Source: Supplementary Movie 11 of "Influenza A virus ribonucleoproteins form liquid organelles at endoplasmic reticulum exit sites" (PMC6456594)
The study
The authors tag influenza A ribonucleoproteins (viral RNA packaged with nucleoprotein, NP, and polymerase), film the cytosolic spots that contain them, called viral inclusions, in live cells, and test how these are affected by changes in the cell's environment and by drugs.

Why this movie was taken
It is the water-addition test; a companion movie shows regular growth medium added instead. A human lung epithelial A549 cell was transfected with GFP-NP and co-infected with PR8 virus (MOI 5), then imaged by confocal microscopy from 16 h post-infection. The single grey channel is GFP-NP, which is incorporated into viral ribonucleoproteins; no other structure is labelled. Water (80% in this assay, ionic strength about 150 to 30 mM) was added at 1 min 3.3 s. One panel; stated interval 1.44 s, though about half the file's frames are repeats; the printed clock runs from 0 to 15 min 6.3 s. Scale bar 10 µm.

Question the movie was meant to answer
Does the distribution of GFP-NP in the cell change after a sudden hypotonic shock, and if so how, where and how fast?

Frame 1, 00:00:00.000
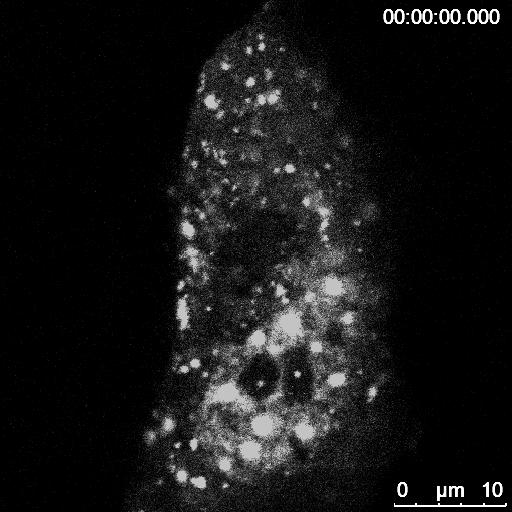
This infected lung epithelial cell is late in the influenza cycle, when its nucleus has been exporting viral ribonucleoproteins (vRNPs): eight RNA segments, each coated with NP and carrying a polymerase. From other work, exported vRNPs bind Rab11 on recycling membranes and gather in cytosolic inclusions, probably where the segments meet before moving to the plasma membrane for budding. GFP-NP reports vRNPs, but also any NP not packaged with RNA, so the marker alone cannot separate the two.

Before water is added, the cell holds much of its GFP-NP in discrete bodies over a dimmer haze. Small ones, under about 1 µm, are scattered through the cytosol toward the tapered end and along one edge. The largest, roughly 2 µm, sit at the broader end in a brighter, bounded haze with two sharp voids, each holding a small spot. That compartment is probably the nucleus and the voids its nucleoli, so the large bodies may be nuclear NP, although nothing marks DNA. The dim central region beside it is then probably cytoplasm filled by organelles that exclude vRNPs.

Water will swell the cell and dilute its salts, proteins and crowding agents together. If weak, concentration-dependent contacts hold inclusions together, they should dissolve quickly into the cytosol; solid aggregates or tightly membrane-bound clusters should persist.

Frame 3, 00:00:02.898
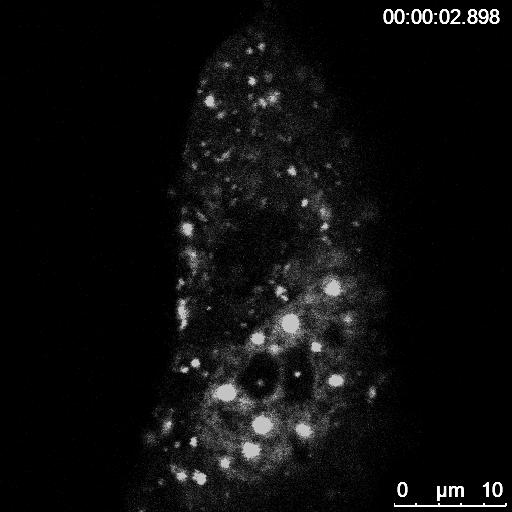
The inclusions are still in their resting state about a minute before water arrives, and the large ones are stable. Each big body at the broad end keeps its place over these 2.9 s, as do the spots in the two voids. Some smaller inclusions beside the dim central region shift by roughly 0.2-0.3 µm, and a few faint ones are lost from view. They may be jostling in the cytosol or riding Rab11 membranes, or leaving the optical section; two time points cannot tell.

GFP-NP dims by nearly half across the whole cell, haze included, while every structure stays in register. Dissolving inclusions should brighten the haze, and a focus change would swap one set of structures for another, so this step says nothing about vRNPs; it is probably an effect of the first scan on GFP or on the detector. With less surrounding glare, several large bodies show rounder outlines, nearer 1.5-2 µm, so my first size estimate was slightly inflated. Roundness fits liquid-like droplets shaped by surface tension, but does not prove it: compact vesicle clusters could look similar.

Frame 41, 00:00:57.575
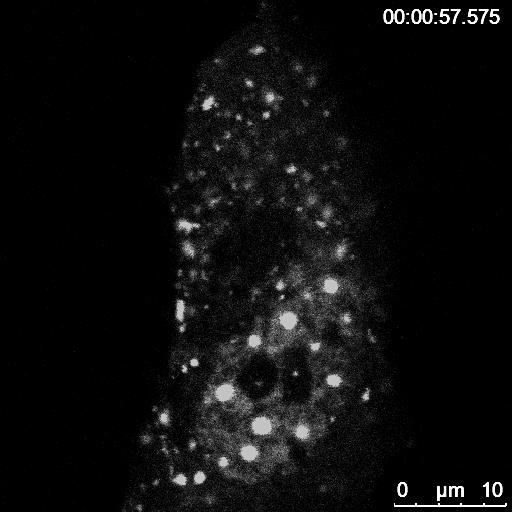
The cell is still in its resting state, about 6 s before water, and its GFP-NP bodies fall into two populations. The small peripheral inclusions are dynamic: over 55 s many change position or neighbours, and two spots near the tapered end come together into one elongated body. That could be fusion of liquid-like inclusions or just two vesicle-bound clusters touching. The streak along the cell edge shortens, leaving a separate small spot beside it.

The large round bodies at the broad end barely move, shifting by about 0.3 µm or less and keeping their spacing, as though held in a shared, slow compartment. They all lie in the bounded haze, roughly 20 by 11 µm, which supports reading it as the nucleus with two nucleoli, though no nuclear marker confirms it. The large bodies are then probably nuclear NP condensates, not cytosolic vRNP inclusions, and could respond to water differently. About 28% of the signal in the cytosol toward the tapered end lies in compact inclusions throughout. Neither population dissolves spontaneously, giving a useful baseline.

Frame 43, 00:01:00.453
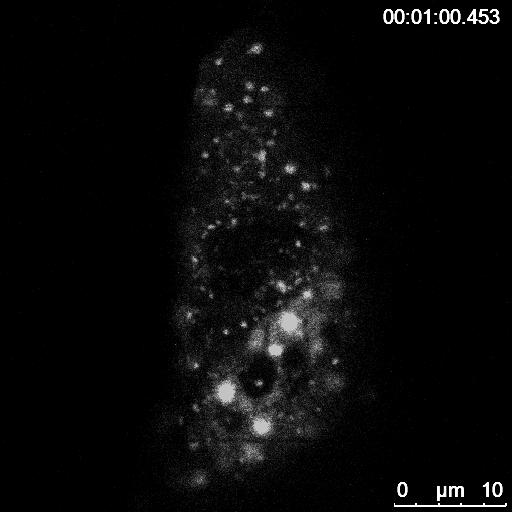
The cell probably has not yet responded to water, since the clock is still about 3 s before the stated addition. What changed is most likely the optical section, perhaps disturbed by preparing to pipette. Several large GFP-NP bodies fade to soft discs at their old positions while others appear sharply at new ones, including one between the two voids. Many small inclusions are replaced by a different set within 2.9 s, far faster than their earlier drift. The cell's outline also narrows and one void shrinks, as expected nearer the cell's top. Dissolution alone would not create new sharp bodies, and the haze does not brighten.

The new level shows that NP bodies occupy different depths. Three large ones stay bright in both sections, so they probably extend through both, fitting globules rather than flat patches.

The cytosol at this depth is as rich in inclusions as the lower one, with a similar share of its signal in compact spots. This gives a reference for the cell's upper part before water.

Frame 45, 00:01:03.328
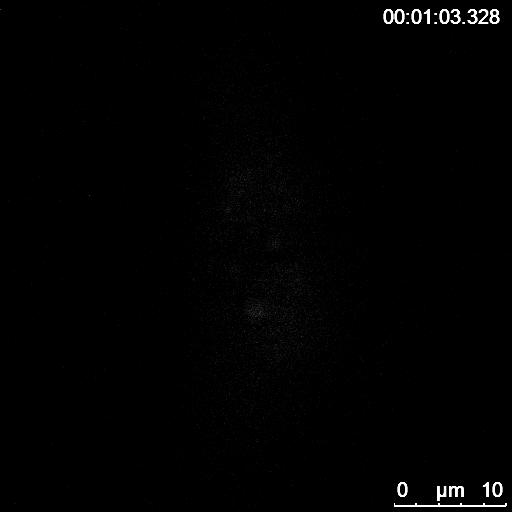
The cell's response cannot be read at this moment, which coincides with the stated water addition. Within 2.9 s nearly all GFP-NP signal disappears, from the large bodies, the small inclusions and the haze alike. Dissolving inclusions would not do this: their NP would move into the cytosol or nucleoplasm and brighten the haze, and swelling would dilute it only modestly. Bursting could release NP, but losing it this completely, this fast, is unlikely. Most probably, adding water pushed the cell out of the confocal section, continuing the focus shift that began in the last frame.

The remaining faint glow still roughly follows the cell's outline, with one blurred patch about 3 µm from the nearest large body seen before, as expected of out-of-focus light from NP at another depth. The test comes when focus returns: inclusions that survived should reappear as sharp spots, whereas dissolved ones should leave a brighter, smoother haze.

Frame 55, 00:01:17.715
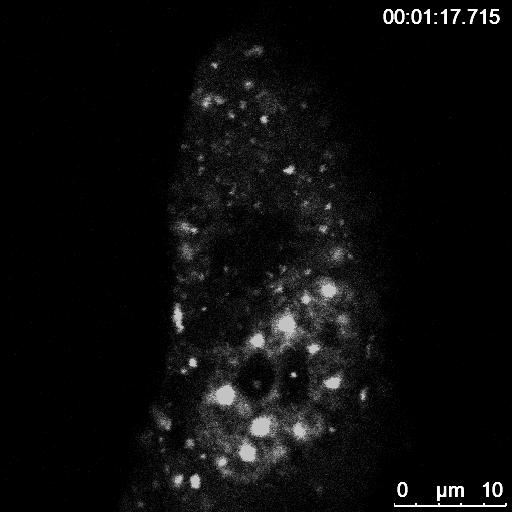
The cell still holds its GFP-NP inclusions about 14 s after the stated water addition, so neither population has dissolved on a large scale. Large bodies of about 1.5-2 µm are again sharp and round at the broad end, while many small inclusions remain scattered toward the tapered end and along the edges. The haze stays low between them instead of becoming the bright, smooth pool expected from released NP. Their return supports the earlier reading that the near-total signal loss was a focus shift rather than dispersal.

The two NP-excluding voids and their central spots also persist, and the cell shows no obvious swelling, though the section may not exactly match the earlier one. Water may still be mixing into the medium or crossing the plasma membrane, so intracellular salts and proteins are probably not yet fully diluted. This early persistence therefore cannot distinguish resistant aggregates from droplets that have yet to experience enough dilution.

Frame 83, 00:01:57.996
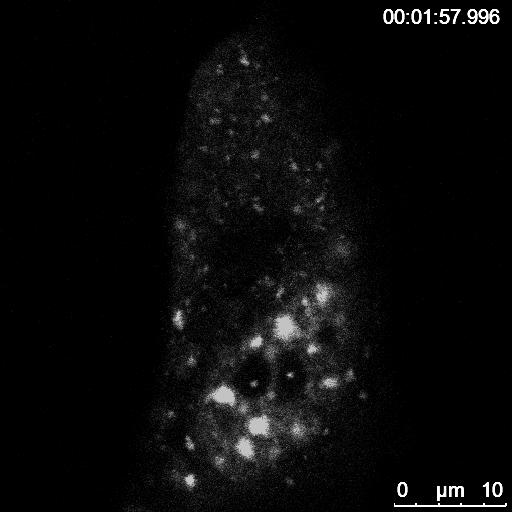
The cell's cytosolic inclusions begin to wane within about 55 s of the stated water addition, while its large nuclear GFP-NP bodies hold. Over these 40 s the share of cytosolic signal in compact spots, toward the tapered end, drops from about a quarter to under a fifth. The brightest spots there lose roughly 40% of their intensity, yet the haze between them barely changes. Bleaching would dim spots and haze alike, and dimmed the whole cell by only about 5% over a similar time before water. Partial dissolution is therefore probable, as expected if dilution weakens contacts between vRNPs and frees material into the soluble pool. The section is also drifting, with the outline narrowing and the void spots sharpening, so focus probably accounts for part of the loss.

The five brightest nuclear bodies stay within roughly 0.5 µm of their earlier positions. They are less uniformly round, though: one next to a void gains a pointed flank that lasts more than 20 s, and the one toward the cell's middle becomes ragged. This could be a small body joining a larger one, early loosening, or a different slice. Clear swelling is not visible.

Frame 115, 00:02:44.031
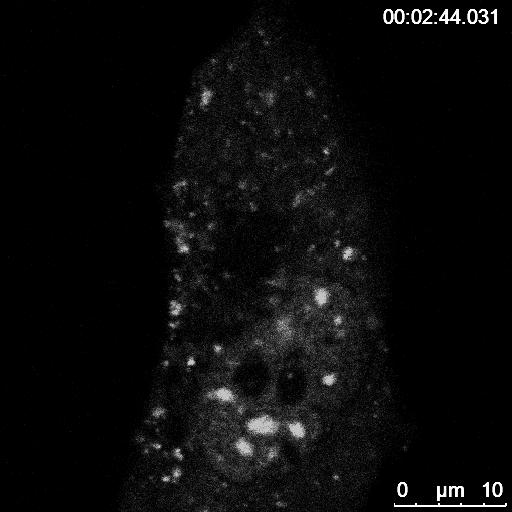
The nucleus now shows a change of its own, about 100 s after water: the brighter, mottled material between its large GFP-NP bodies thins, leaving a more even haze with isolated bodies. The haze itself falls only slightly, so weakly held nuclear NP may be spreading through the nucleoplasm, although bleaching and a new slice contribute.

The large body on the midcell side of the voids does not report dissolution. It stays bright until about 2:27, then fades between consecutive scans to a soft patch at the same place, and the smaller body beside the left void fades too. The body below the voids meanwhile lengthens from about 2 to 3 µm, its neighbour sharpens, both void spots fade and the broad end widens. A section moving toward the cell's base explains all of these together, perhaps helped by swelling.

The same shift brings more inclusions into view along the cell edge. Even so, cytosolic spots hold no larger share of the signal than at 1:58, well below the level before water, so the cytosolic loss is unlikely to be only a missing slice.

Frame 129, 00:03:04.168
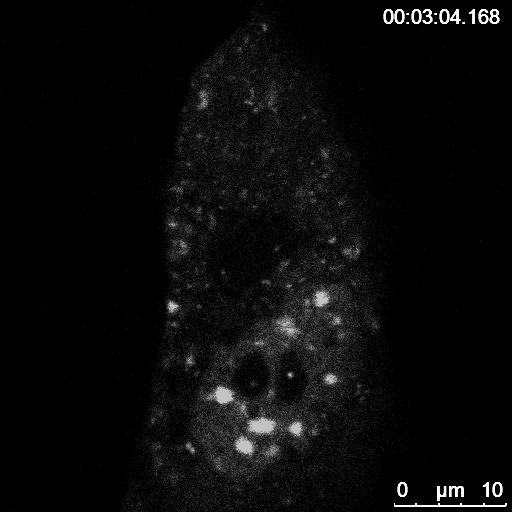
The nucleus keeps its large GFP-NP bodies condensed two minutes after the stated water addition, and the apparent midcell loss partly reverses. The midcell body, reduced to a soft patch, regains a sharper, irregular core at the same site, while the void spots return, the right one abruptly in the last 3 s. Small inclusions along the cell edge beside the broad end fade as these features sharpen, and that edge draws in slightly. This pairing fits the section moving back up from the cell's base, and confirms that the midcell fading was mostly focus.

The body beside the left void becomes more compact, its pointed flank shrinking, which could be liquid-like rounding or another slice. The summed light of the six main nuclear bodies is almost unchanged over this interval, so any dilution that has reached the nucleus has not yet dispersed them. The cytosol, by contrast, keeps only about half of its starting share of signal in compact inclusions, so the two populations are beginning to part. In-plane swelling is still not clear.

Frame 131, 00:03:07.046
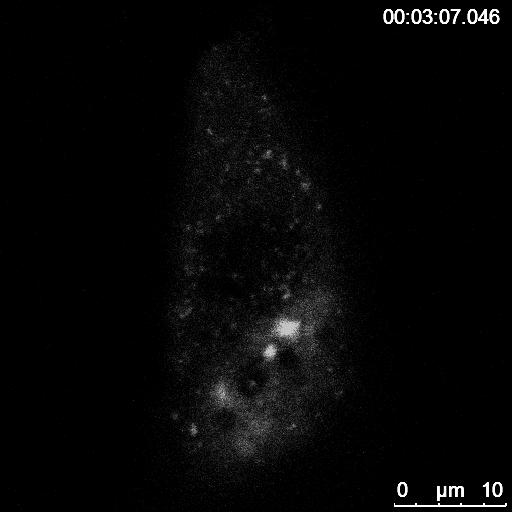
The cell most likely has not dissolved its nuclear bodies in these 2.9 s; the confocal section has jumped toward its top. The bodies below and beside the voids become soft patches near their old positions, while the midcell body turns bright and compact at its own site and a sharp body of about 1 µm appears between the voids. The narrower outline and smaller voids fit a higher slice, and water-driven dispersal would not sharpen some bodies while blurring their neighbours.

This section resembles the one just before water, which also had a body between the voids, so high-lying nuclear condensates survive two minutes after addition. The same comparison is less kind to the cytosol. Compact inclusions there held about 29% of the signal in the earlier high section and hold about 15% now, and the brightest spots are less than half as intense. The depths may not match exactly, but a loss visible in both high and low sections is unlikely to be focus alone.

A third NP-poor pocket, about 2 µm wide, appears beside the left soft patch. It is probably a void at this depth rather than new swelling.

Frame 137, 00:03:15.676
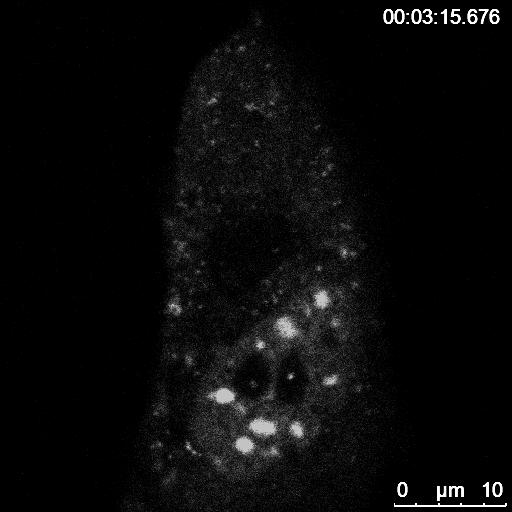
The nucleus still has its full set of GFP-NP bodies about 2 min 12 s after the stated water addition, which supports my view that the blurred bodies at 3:07 were out of focus rather than dissolved. After staying at the high section for about 3 s, the confocal plane seems to sink through the cell. The bodies below and beside the voids sharpen stepwise at their old sites, while the high-lying one between the voids shrinks to a small spot nearby. NP recondensing from the haze could also brighten bodies, but would not explain the simultaneous change in voids and outline.

The body beside the left void passes from round to pointed within 2.9 s, so the rounding I considered at 3:04 was probably a different slice. The third NP-poor pocket fades, as expected of a cavity confined to one depth.

Small inclusions reappear along the cell edges, but they do not recover their earlier numbers or brightness. At this familiar level compact spots hold about 13% of the cytosolic signal, half of what they held when focus first returned. The wider outline follows the lower section, so swelling remains unproven.

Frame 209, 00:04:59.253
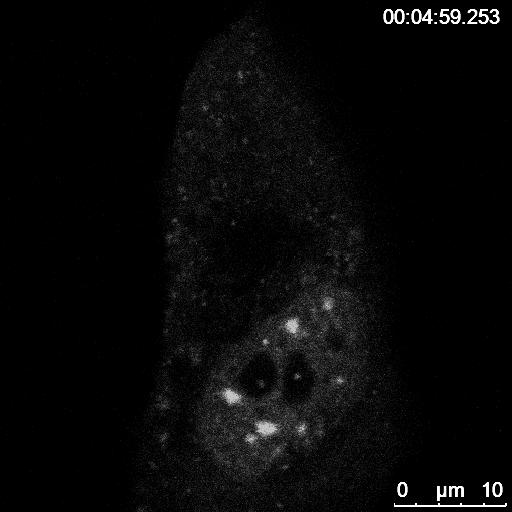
The cell's dissolution now reaches the nuclear bodies as well, about 2.5-4 min after the stated water addition. All six main GFP-NP bodies lose light together, about a third in sum. The small ones lose most: the lowest and the one nearest midcell's outer edge go from about 1.5 µm to nearer 1 µm. The nuclear haze falls by only about a tenth and the voids and their central spots stay sharp, so bleaching or a focus jump explains this poorly. NP is probably leaving the bodies for the nucleoplasm as dilution weakens the contacts holding them.

Cytosolic inclusions continue to fade without any jump, and compact spots now hold only about a tenth of the signal, leaving a nearly smooth cytosol. Released vRNPs should raise the haze, but bleaching and swelling would lower it, so the slight dimming seen is not evidence against release.

The large bodies, voids and bounded haze shift together by roughly 0.5 µm, and the haze has a smooth, oval edge, strengthening the reading of a nucleus with nucleoli. The lowest body moves up to touch its neighbour but stays distinct and then shrinks, so full fusion is not seen.

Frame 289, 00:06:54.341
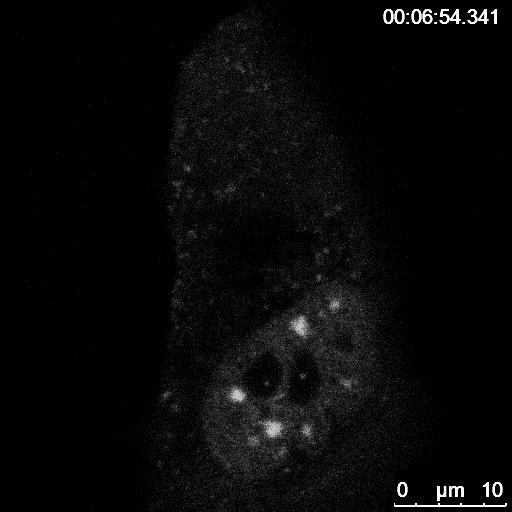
The cell reaches the low point of its response in this interval. The six main nuclear GFP-NP bodies fall to about half of their light before water near 5:45-6:00, then stop shrinking and regain a little by 6:54. Cytosolic inclusions are also at a floor: dim spots come and go, but their share of the signal no longer falls. Dissolution has therefore run to a plateau about 5 min after water, perhaps because dilution has stopped or is being reversed by volume regulation.

Smaller nuclear bodies have lost the larger share. The small body above the left void fades within about 40 s, and the satellite beside the lower body fades to a diffuse patch without merging. Small bodies have more surface per volume, so they would shrink first if dilution lowers NP below the level needed for condensation, although slight focus drift could also remove them.

The body beside the left void changes from elongated to round by about 5:56 and stays so, and the lower body ends more compact. Relaxation under surface tension would do this, as would partial loss of material. The bounded haze stays brighter than the cytosol, and its voids barely change.

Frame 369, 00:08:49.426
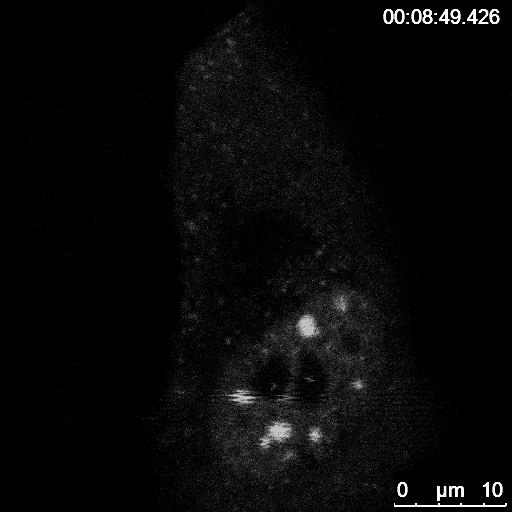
The nuclear GFP-NP bodies are growing back nearly 8 min after the stated water addition. Their summed light rises by about a quarter, with most of them brightening together, while the nuclear haze dims by about 15% and the cytosolic haze hardly changes. A thicker slice through one body would not do this, and bleaching can only remove light, so the bodies are probably recruiting NP from the surrounding nucleoplasm. The cell may be recovering its volume and so concentrating its contents again, though nothing here measures volume.

The cytosol stays at its floor. Faint spots come and go along the edge opposite the nucleus, with no clear further loss and no recovery, so cytosolic vRNP contacts are not re-forming on the same schedule.

The lower body widens and its satellite sharpens from about 7:51, moving roughly 0.5 µm closer until they touch without rounding into one. The satellite's return could be the same regrowth, or partly focus.

The body beside the left void has not fragmented: its striped look, shared by nearby voids, is sudden movement during scanning.

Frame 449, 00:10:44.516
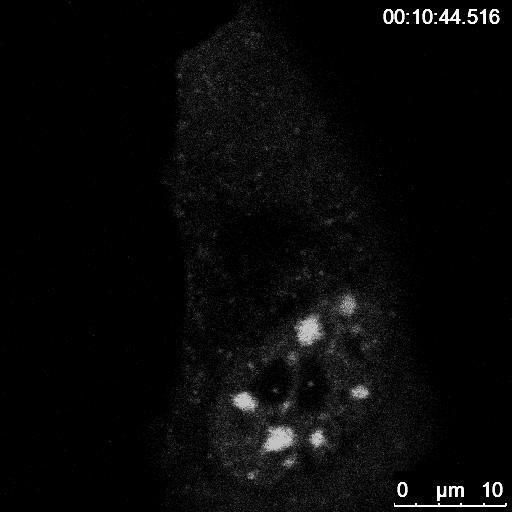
The nucleus is recondensing its GFP-NP into larger bodies, while the cytosol stays nearly smooth with only faint, scattered inclusions. The six main bodies gain more than a third in summed light and return to about their level before water, despite bleaching. The nuclear haze falls by nearly a fifth at the same time, as expected if soluble NP is feeding them. The voids and their spots change little, so a new slice explains this poorly. Small NP spots also gather in the strip between the voids.

The satellite below the voids joins the lower body through a neck by 9:06 and is absorbed into one outline by about 9:46, leaving a mass of about 2.5 µm. This is the best fusion candidate so far, yet the mass remains angular a minute later, so its material is probably viscous or gel-like, or confined by chromatin.

Having shrunk first and regrown after, the bodies behave like condensates following a concentration that fell and then recovered. Rabies virus condensates likewise dissolve in hypotonic medium and re-form smaller within 10-15 min (PMC5498545). Volume recovery is the simplest cause; lower salt favouring charge-based NP-RNA contacts is another, and neither is tested here.

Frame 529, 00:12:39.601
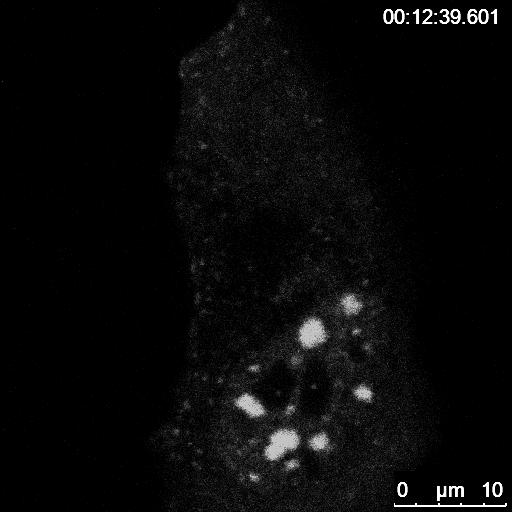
The nucleus goes on gathering GFP-NP into its bodies about 11.5 min after the stated water addition, and the cytosol shows no lasting return of its earlier bright inclusions. The six main bodies gain a further tenth or so in summed light while the nuclear haze loses nearly a fifth, so transfer from the nucleoplasm is still the likeliest reading. Faint cytosolic spots come and go, so material that left these inclusions has probably not reassembled on a large scale.

The nuclear bodies change shape slowly without relaxing into spheres. The body beside the left void lengthens from about 2 to nearly 3 µm, mostly by 11:42, while the midcell body grows slightly and becomes smoother. The lower mass goes from angular to two-lobed, so the complete absorption I described at 9:46 was probably too strong: its parts may have only partly fused, as expected of viscous or gel-like material. Its other small neighbour remains separate.

The void spots fade while a small body above the left void sharpens, so some of this reshaping may be a different slice, but a slice change alone would not drain the haze.

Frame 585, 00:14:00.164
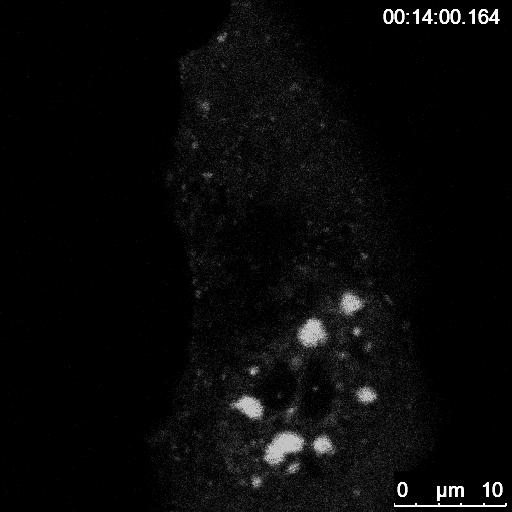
The presumed nucleus keeps its GFP-NP bodies nearly 13 min after the stated water addition, and the two-lobed lower mass becomes more continuous. Its waist fills by about 13:08, leaving a curved body roughly 3.5 µm long that does not round up afterwards. That favours partial fusion of slow, viscous or gel-like material over two bodies merely overlapping, though a different slice could also hide the waist. The body beside the left void instead draws out a pointed flank that lasts most of the interval, while the midcell body barely changes.

In the cytosol, a few discrete spots reappear along the tapered end, mostly from about 13:30, and some persist for 30 s. This slightly weakens my reading that cytosolic inclusions stay dispersed: some vRNPs may be regrouping, or inclusions are entering the section. They remain far fewer than before water.

The lower nuclear bodies move roughly 0.2-0.4 µm away from the upper pair, too little to establish swelling.

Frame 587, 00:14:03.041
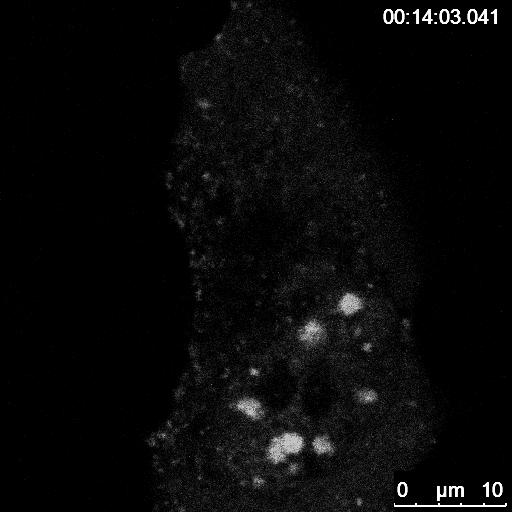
The cell has most likely not redistributed its NP in these 2.9 s; the confocal section has probably moved toward its base. The midcell body fades to a soft patch at its own site, several other nuclear bodies dim in place, and both void spots disappear, while the cell outline widens near the broad end. The body farthest toward midcell stays compact, so it probably extends through both depths.

This section shows many small, faint GFP-NP spots along the cell edge opposite the nuclear bodies. They appear too suddenly and together to be vRNPs reassembling, so some cytosolic inclusions probably persist near the base. My account of a nearly smooth cytosol therefore partly reflected the depth being imaged, although these spots remain dimmer than many inclusions before water.

The lower mass again shows two lobes, one brighter and rounder, with a notch between them. The continuous body I described at 14:00 was thus probably two joined or overlapping bodies, weakening the case for completed fusion.

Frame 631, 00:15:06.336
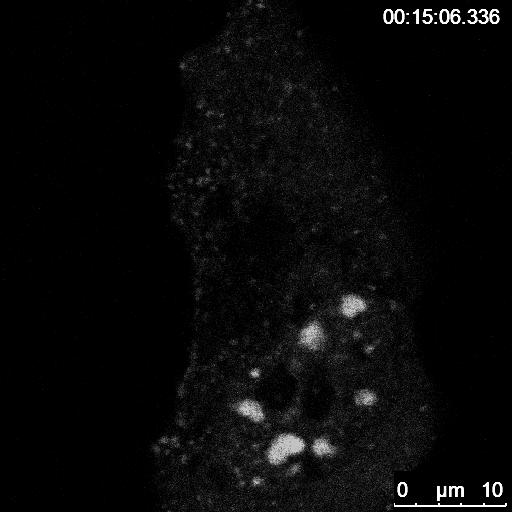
The cell ends the movie, about 14 min after the stated water addition, with its presumed nuclear GFP-NP bodies condensed and nearly fixed in place. The notch in the lower mass fills within about 9 s and stays filled as a curved body roughly 3.5 µm long, so the two lobes are probably joined at this depth; I discounted fusion too strongly at 14:03. The mass still does not round up, which fits slow, gel-like material. The pointed flank beside the left void shortens slightly.

Many faint cytosolic spots persist along the cell edge and toward the tapered end throughout this minute, so they are not a momentary focus effect. Their number is near that before water, but they are far dimmer and hold only about half the earlier share of the cytosolic signal. Cytosolic inclusions are therefore weakened rather than abolished, and some may be regrouping.

In the companion movie, added growth medium causes the same brief blackout and the signal then dims by about half, yet inclusions keep their share of it. Bleaching and pipetting therefore do not explain the loss here, and water is the likely cause, with one cell in each arm. Other cells restore their volume within minutes of hypotonic shock, which might explain the nuclear regrowth; this cell never swelled clearly.

